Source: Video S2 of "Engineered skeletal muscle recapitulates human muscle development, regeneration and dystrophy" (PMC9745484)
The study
The authors derive skeletal muscle from human pluripotent stem cells without transgenes or serum, in flat cultures and in two 3D formats, and test the tissues as models of muscle development, repair and Duchenne muscular dystrophy. In skeletal muscle organoids (SMO), undifferentiated induced pluripotent stem cells are cast in a ring-shaped collagen/Matrigel hydrogel and differentiated inside it with timed growth factors and small molecules.

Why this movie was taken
It belongs to the first check of how the cultures behave; companion movies show 2D cells and engineered skeletal muscle (ESM), made from already differentiated cells. One SMO, matured for 3 weeks on metal holders, is filmed in a single view. The pale loop is the tissue ring; the two large rounded objects it passes around should be the holders. No fluorescent marker, drug or electrical stimulation is mentioned. The exact cell line, frame interval and scale are not given. The file is matched by its caption; an ESM ring could look similar.

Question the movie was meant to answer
Does the tissue ring show any activity of its own and, if so, where and in what pattern over time?

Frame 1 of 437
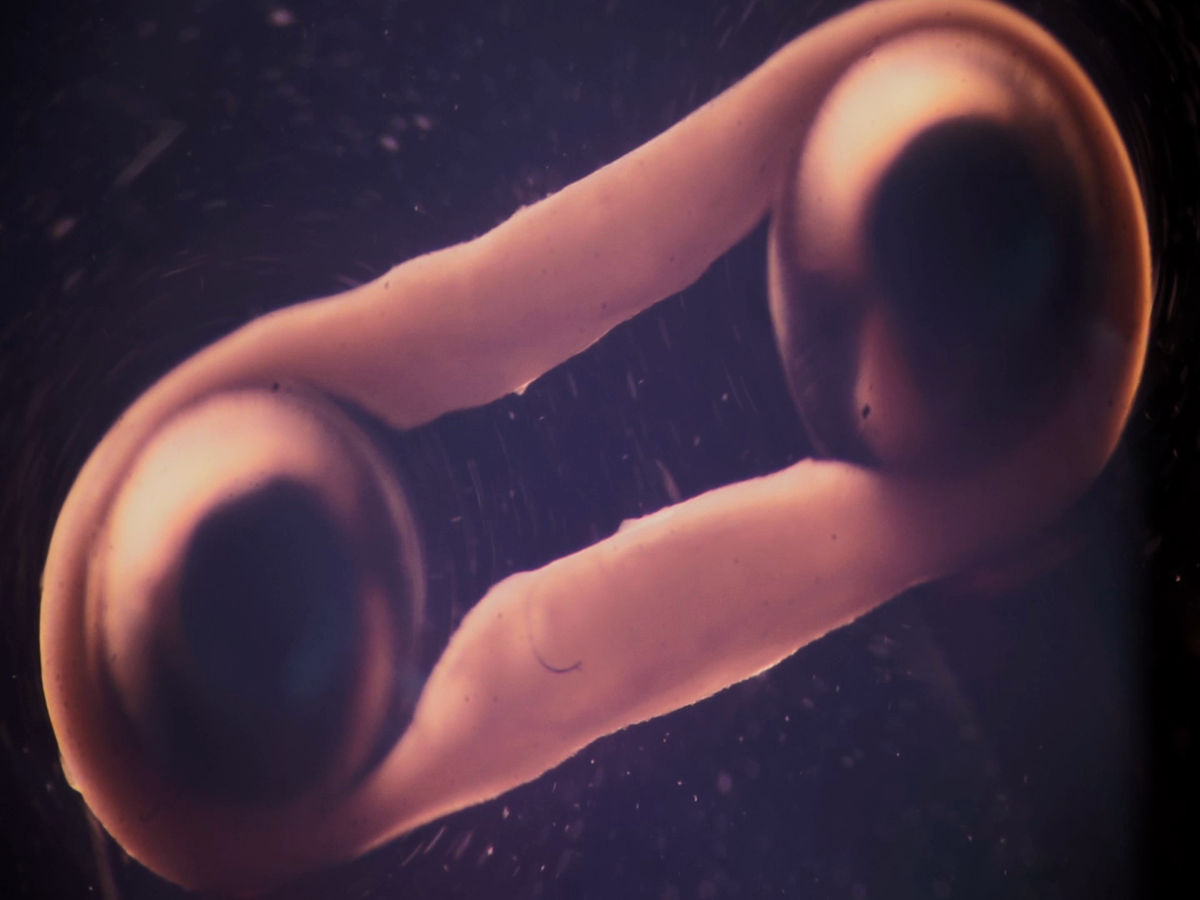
This organoid is a ring of human muscle grown from pluripotent stem cells inside a collagen/Matrigel gel, then matured for three weeks on two holders. The holders act somewhat like tendon attachments: they resist shortening, and in engineered muscle generally such tension helps myotubes align along the load. The cells have formed a dense, continuous, light-scattering tissue, with two smooth-edged arms running between the holders and thinner bands wrapping around them. Its compact, taut form fits cells having pulled the gel together, though the casting mould also set the ring shape. Individual fibres, and any non-muscle cells such as neurons, cannot be resolved without labels.

In skeletal muscle, membrane depolarisation releases calcium from the sarcoplasmic reticulum, and actin and myosin then shorten the sarcomeres. Adult muscle normally waits for a motor nerve, but immature cultured myotubes can fire on their own. With no stimulation mentioned, the movie asks whether fibres here do so, and whether they act locally or together.

One frame gives only a starting shape and cannot separate rest from contraction. Arm edges and the dark filament on the lower arm offer landmarks; local shortening would count as activity, whereas drift shared with the holders would not.

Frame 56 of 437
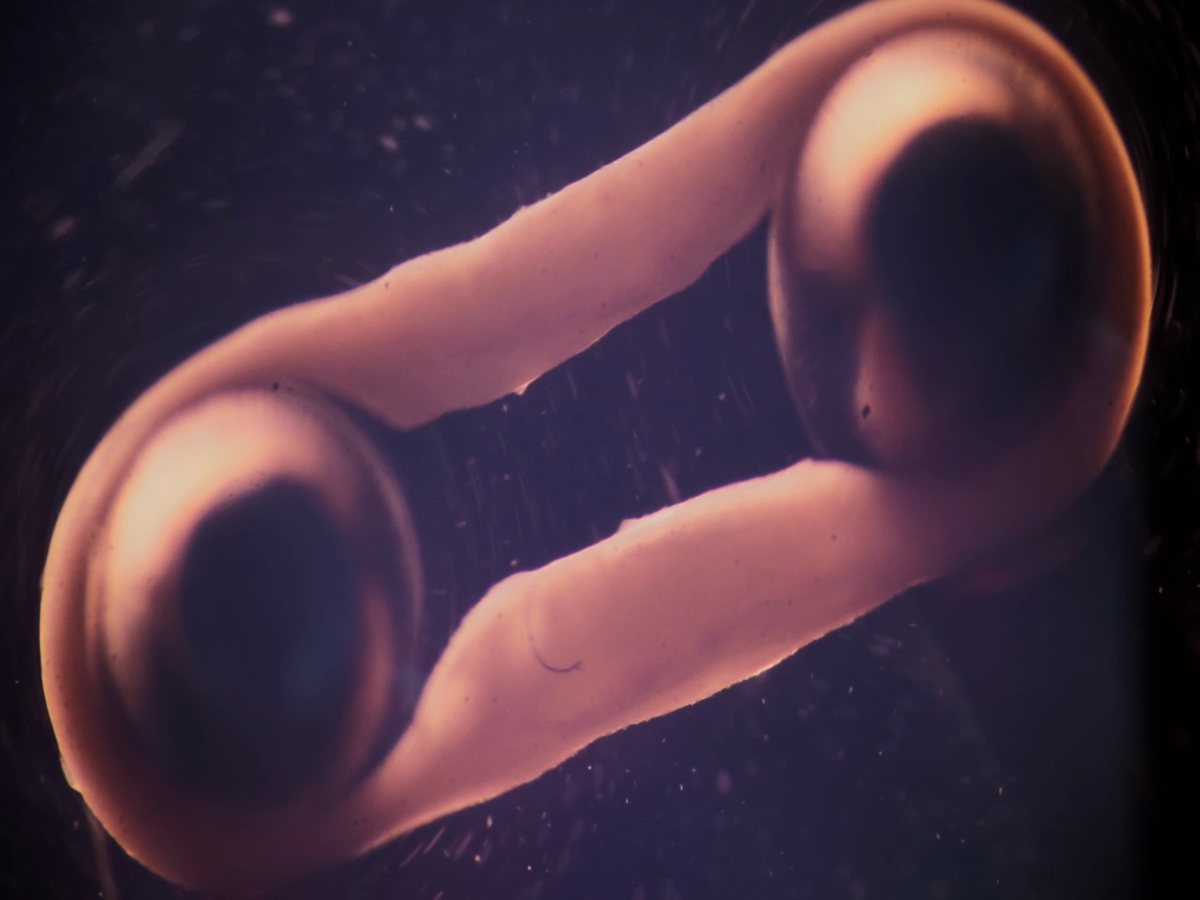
The muscle ring stays mechanically quiet over this interval. Both arms keep their outline, and the small tag on the inner edge of the upper arm and the filament on the lower arm hold their places in every frame relative to the holders, so no fibre group shortened enough to drag the surrounding tissue, even briefly. This gives a resting baseline against which later movement can be judged.

Quiet does not mean inactive. The holders probably keep the tissue under near-isometric load, so scattered myotubes could develop force while their stiff, passive neighbours hide any shortening. Calcium signals or subthreshold depolarisations would also be invisible without a reporter. The steady outline does argue against sustained, tetanus-like shortening of either arm. If the fibres do fire spontaneously, their activity is probably intermittent or too weak and local to show here.

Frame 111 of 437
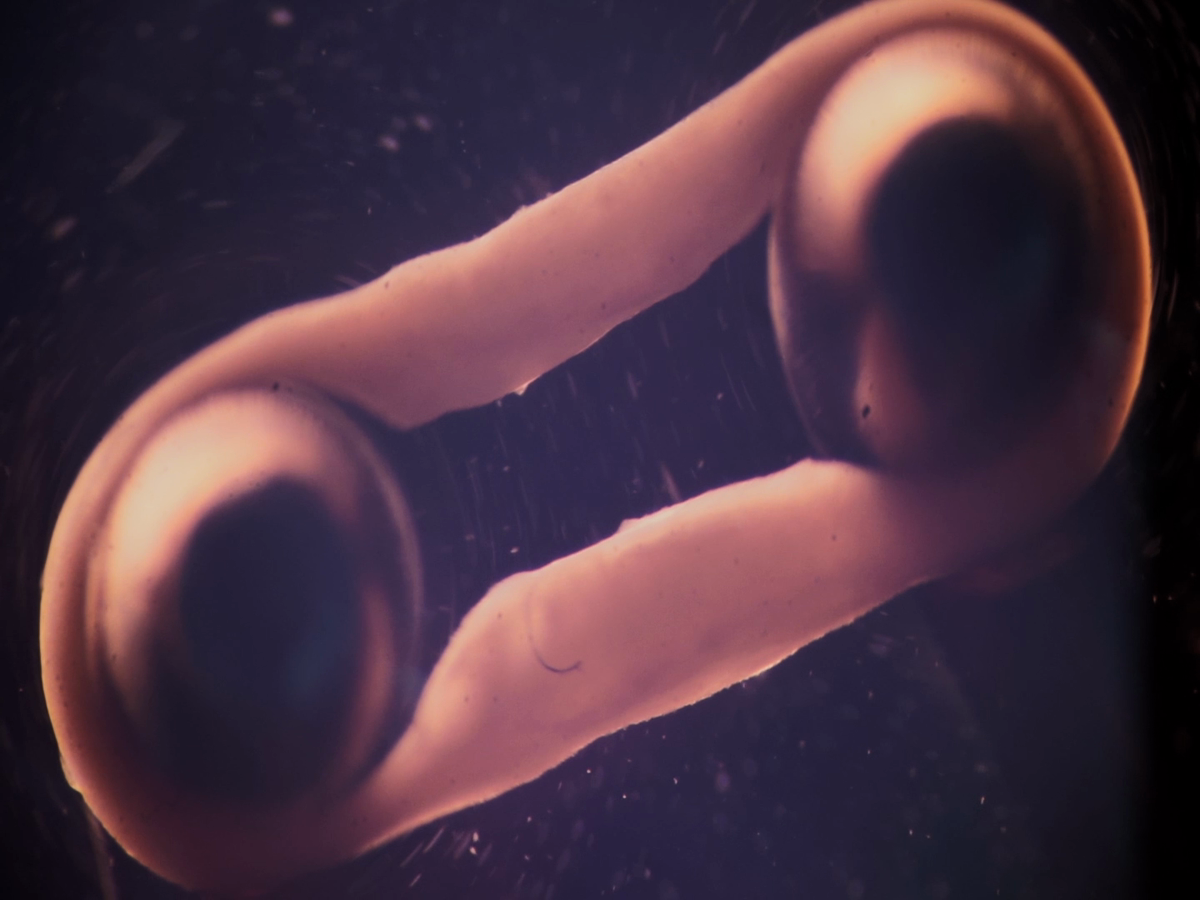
The muscle ring again shows no measurable shortening: the filament and the outline of the lower arm, the tag on the upper arm and both arms' edges stay put relative to the holders in every frame. Any spontaneous firing over this stretch was too weak or too local to move the tissue.

The longer quiet period also argues against a slow contracture, in which calcium stays high and the arms gradually tighten or narrow. Resting tension from the gel, cell cytoskeletons and any sarcomeres is therefore probably in balance with the holders. A strong contraction of the whole ring, even one as brief as a single twitch, did not happen here unless it fell between two successive frames. The stillness cannot tell silent fibres from fibres firing out of step, whose small forces the surrounding tissue would absorb.

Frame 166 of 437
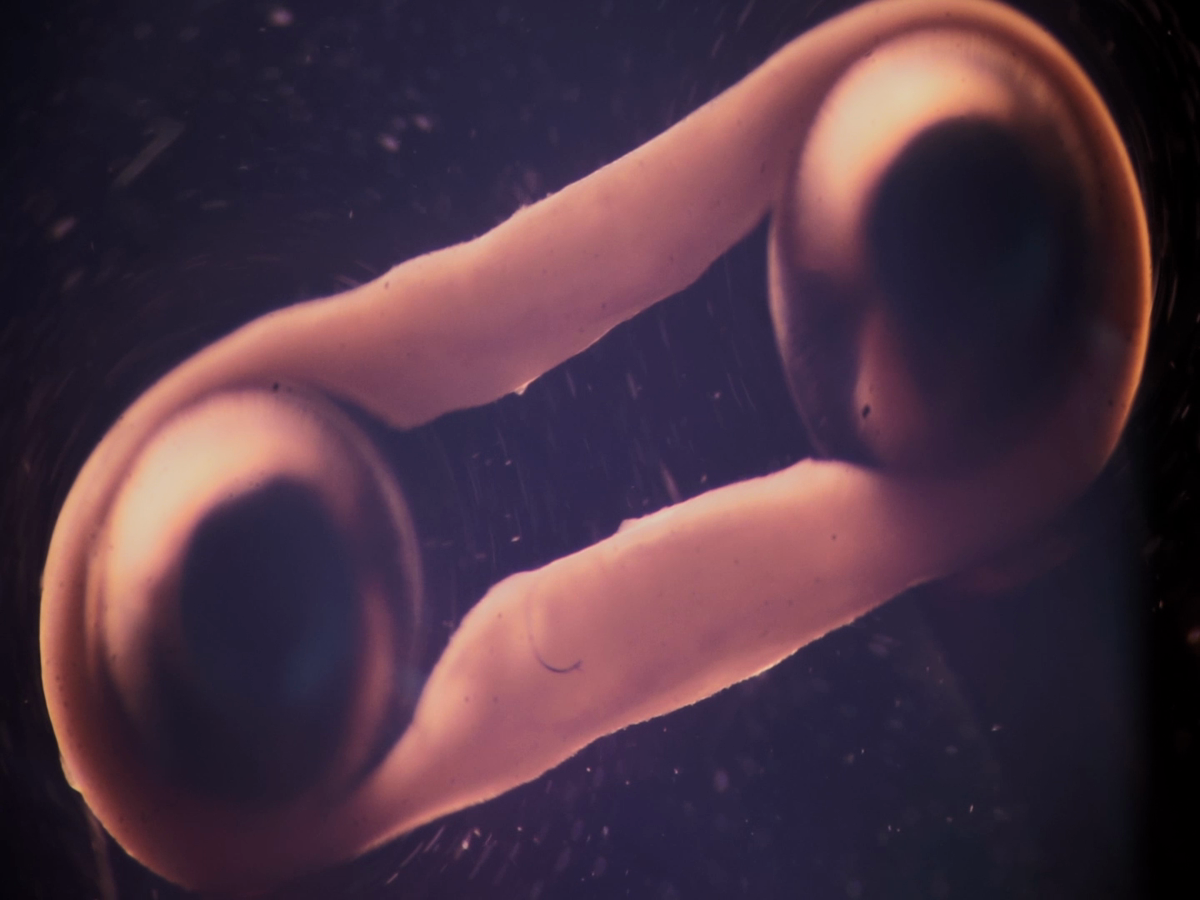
The muscle ring still shows no shortening that can be resolved. The tag on the upper arm, the filament on the lower arm and the inner corners where each arm meets a holder all keep their relative positions. Loose particles in the medium do shift, so the recording is live and the stillness belongs to the tissue.

The inner corner where the lower arm meets the far holder adds a useful check. If fibres in the free arm shortened while those wrapped around the holder stayed relaxed, tissue should be pulled out of the bend toward the arm. That corner, and a small bump on the outer surface of the near bend, do not slide, which argues against an internal tug of war in which one segment shortens by stretching another.

Fibres are therefore probably at rest, or firing too sparsely to overcome the stiffness of the matrix and neighbouring cells. Stillness alone says nothing about whether the fibres could contract if stimulated.

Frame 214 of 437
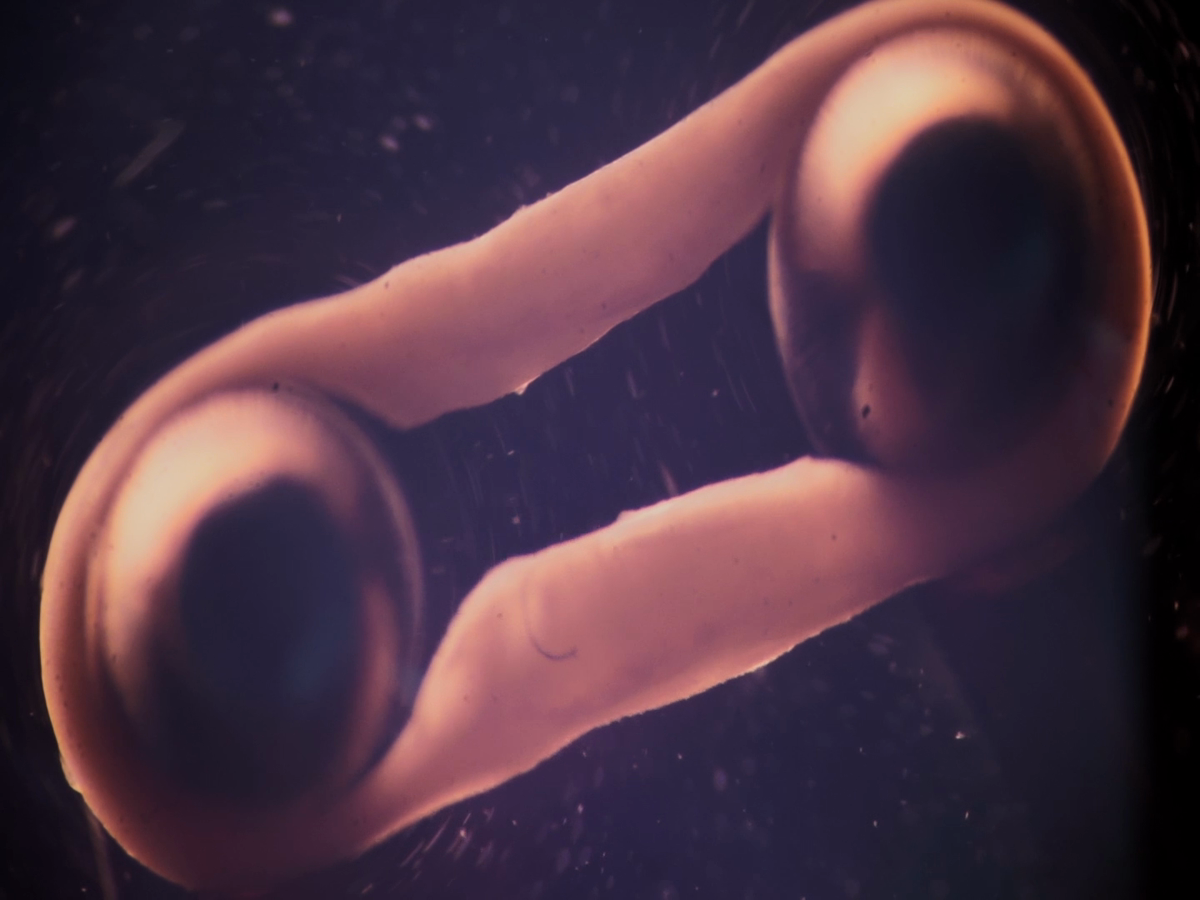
Fibres in the lower arm have probably fired on their own, giving the first clear movement of the ring. The arm holds its resting shape until about frame 211, then the segment carrying the filament swings inward, toward the upper arm, by nearly a tenth of the arm's width. Its inner shoulder and outer margin move with it, while the inner corner by the far holder moves much less. The upper arm and holders stay put, so drift or a bump to the dish is unlikely. A particle drifting outside the ring keeps its course, so a flow strong enough to push the arm is not seen there.

This late, abrupt onset fits a twitch better than slow gel remodelling: a fibre group probably depolarised, released calcium and pulled enough to bend its passive neighbours. The filament already creeps a little toward the far inner corner, so the free arm may be shortening as well as bending. Activation therefore seems regional rather than ring-wide. Relaxation is not yet seen; a return to the resting position would support a twitch.

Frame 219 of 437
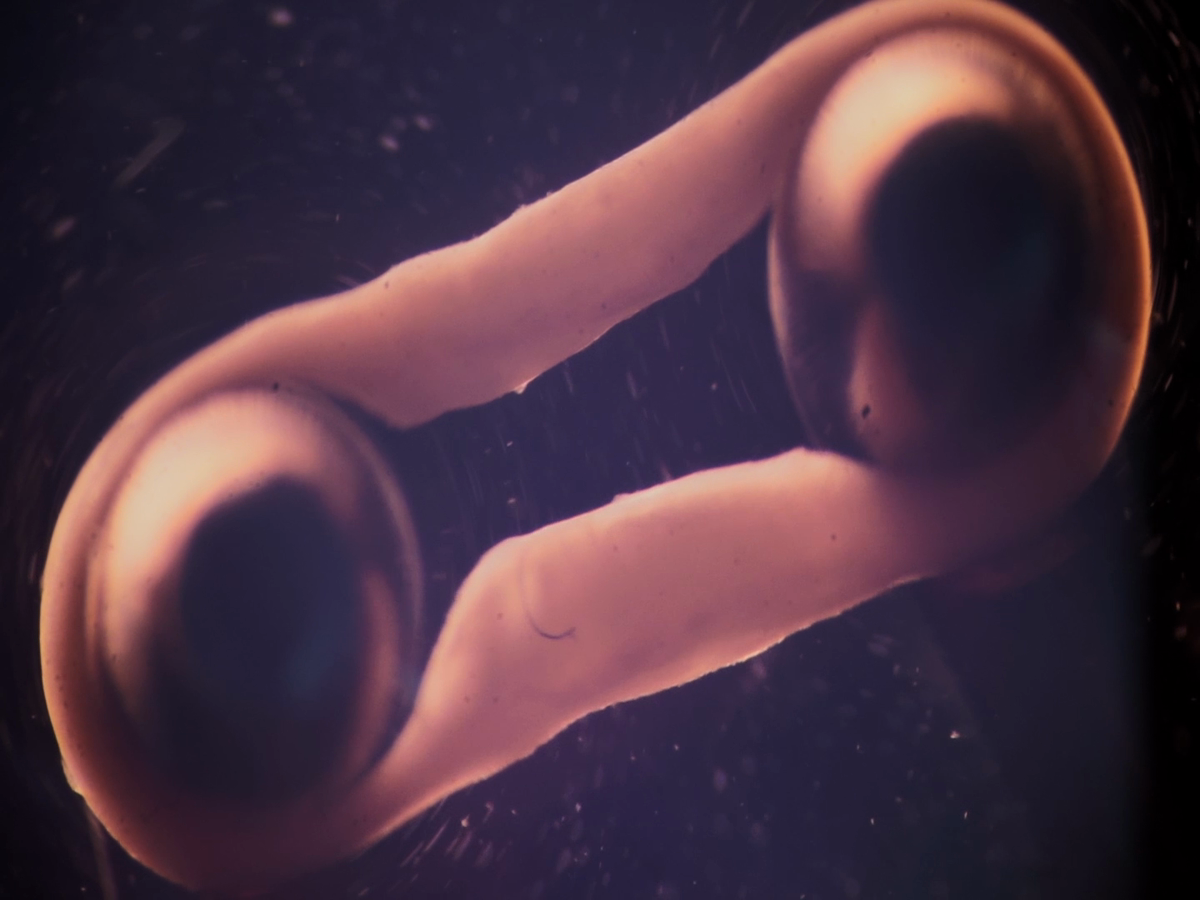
Fibres in the lower arm keep pulling: its free middle swings further toward the upper arm, fast at first and then slowing almost to a halt at about a fifth of the arm's width. The upper arm, its tag and the holders stay put, so this is still a regional contraction.

The free arm now shortens as it bends. The filament moves toward the far holder and the inner corner there moves back toward it, cutting the distance between them by about 5%, so the two ends of this stretch are drawn together. The segment from the shoulder back around the near holder instead lengthens by about 3%, and tissue on that bend begins to slide toward the lower arm. The active fibres therefore probably lie between the shoulder and the far holder, pulling on more passive tissue behind them, though rotation out of the plane could account for part of these changes. The far inner corner also rises inward, about half as far as the filament.

The slowing probably marks myotube force coming into balance with the elastic pull of matrix, passive cells and holders. The held position fits overlapping twitches or a brief burst; a single twitch near its peak is also possible, since the frame interval is unknown.

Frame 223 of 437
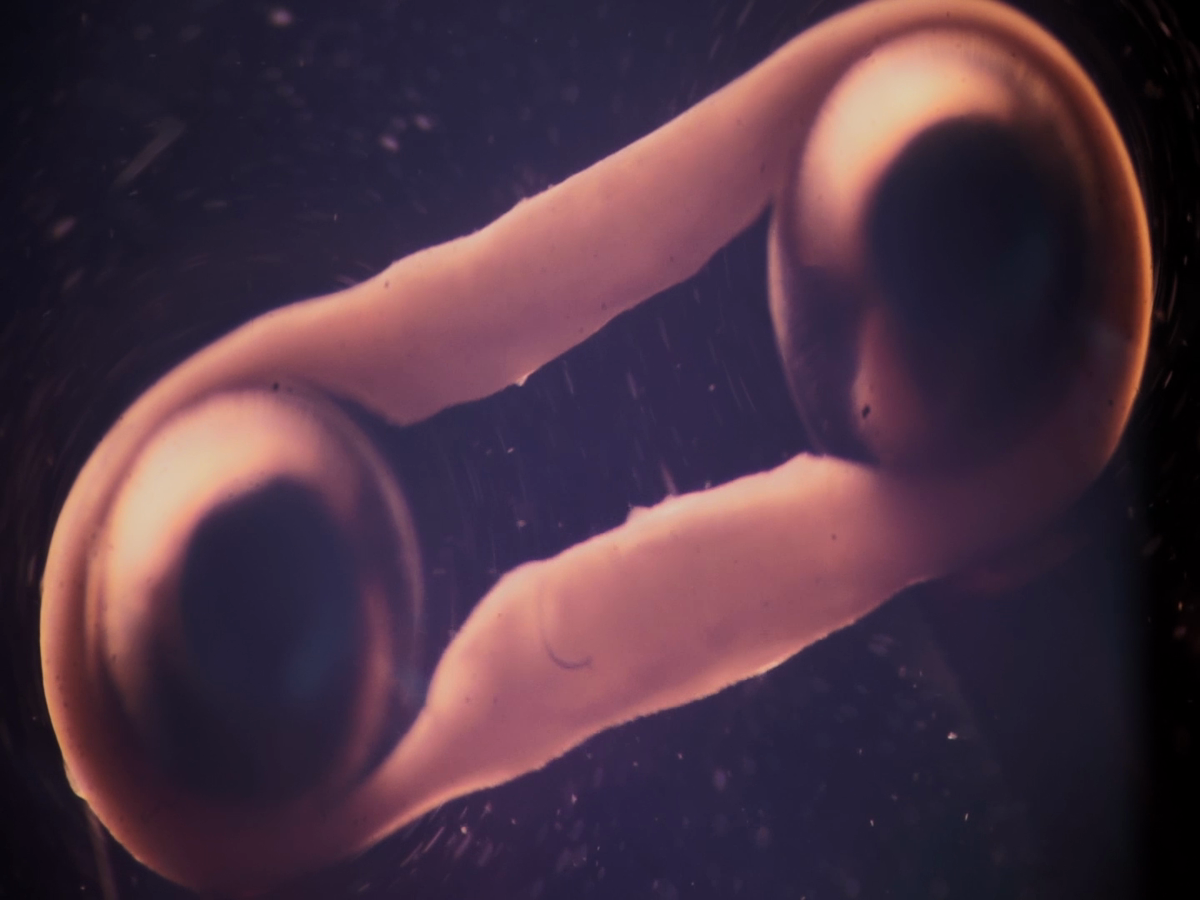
Fibres in the lower arm have let go, but probably not all together. After its near-halt, the free middle reverses and swings back to its resting line within about four frames, faster than it rose. So fast a return fits relaxation, in which calcium is pumped back into the sarcoplasmic reticulum, cross-bridges detach and stretched matrix recoils, but it may also be helped by other fibres starting to pull. It supports transient contraction and weakens the idea of lasting contracture.

The return also has a lengthwise component: the filament and the small nub on the inner edge end up displaced toward the far holder, the nub catching up late. The gap between the nub and the inner corner narrows by about 7% while the whole free arm is already lengthening again, and the edge there becomes more crumpled. Fibres nearer that holder may therefore still be shortening as those by the shoulder relax; untwisting of the arm could look similar.

The upper arm joins in at about frame 221. Its far part moves first, toward the far holder and slightly outward, and the tag follows. Activity is therefore no longer confined to the lower arm, with fibres near the far holder the likely new source.

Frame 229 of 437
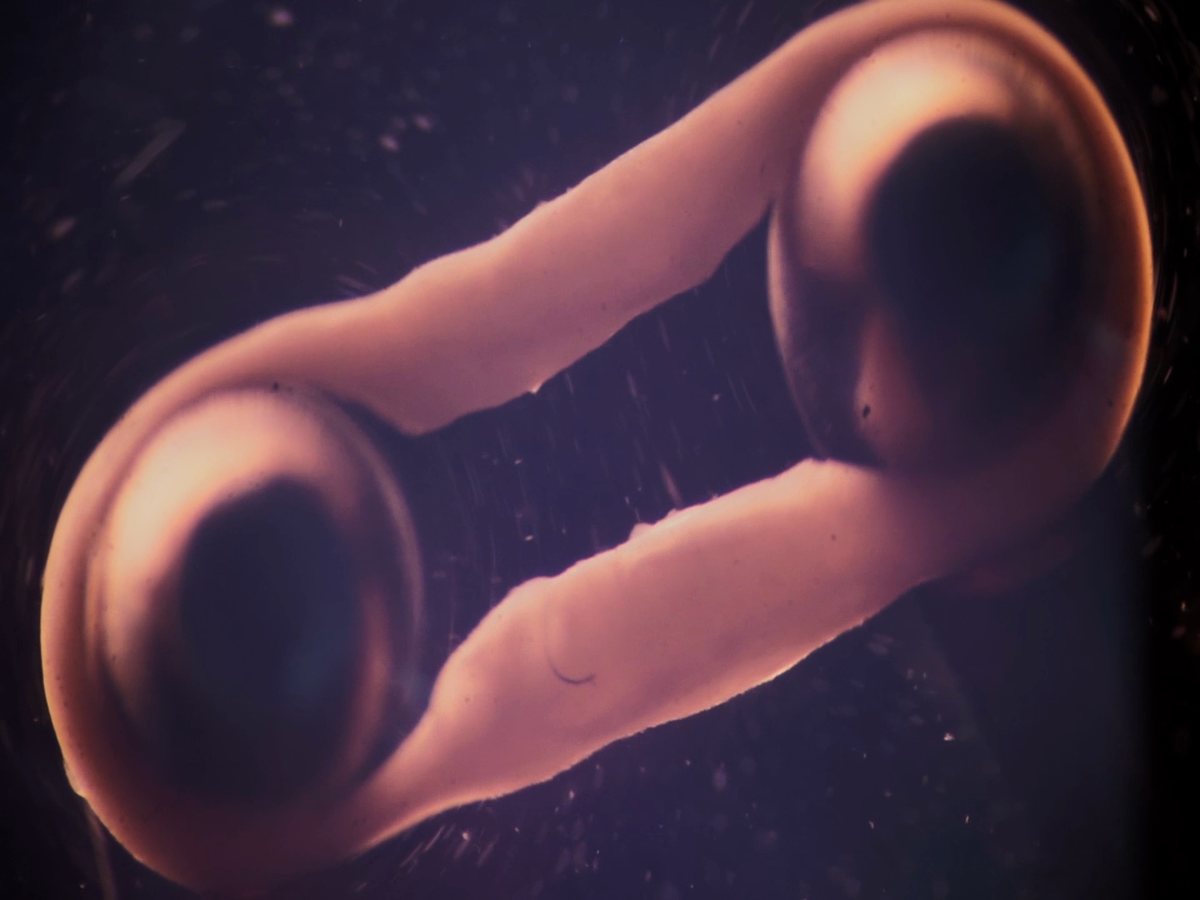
The lower arm does not stop at its resting shape: it swings on outward past it, by about half the size of its inward swing, slowing nearly to a stop. Recoil of stretched matrix should end at the resting line, so another force probably acts now, perhaps fibres on the arm's outer side or a pull along the ring from the far holder; rolling of the arm could add to it.

The upper arm is now clearly active. Its tag travels toward the far holder, and the outer margin near the near holder travels further still. The far part of the arm turns back first, while the tag and the tissue by the near holder are still moving. The tag, the inner corner by the near holder and the outer margin then swing inward, still moving at the end, while the outer margin grows wavier. Tissue on the near bend meanwhile has slid the other way, toward the lower arm, so the stretch of ring between that bend and the upper arm is lengthened.

Fibres toward the far holder have probably fired, drawing both arms that way, with uneven force then bending passive neighbours. The arms start about ten frames apart, suggesting separately excited fibre groups, but too few events exist to tell a spreading signal from chance. At the end both arms move the same way, so mechanical coupling around the holders could contribute; the staggered timing and fixed holders argue against a simple bump.

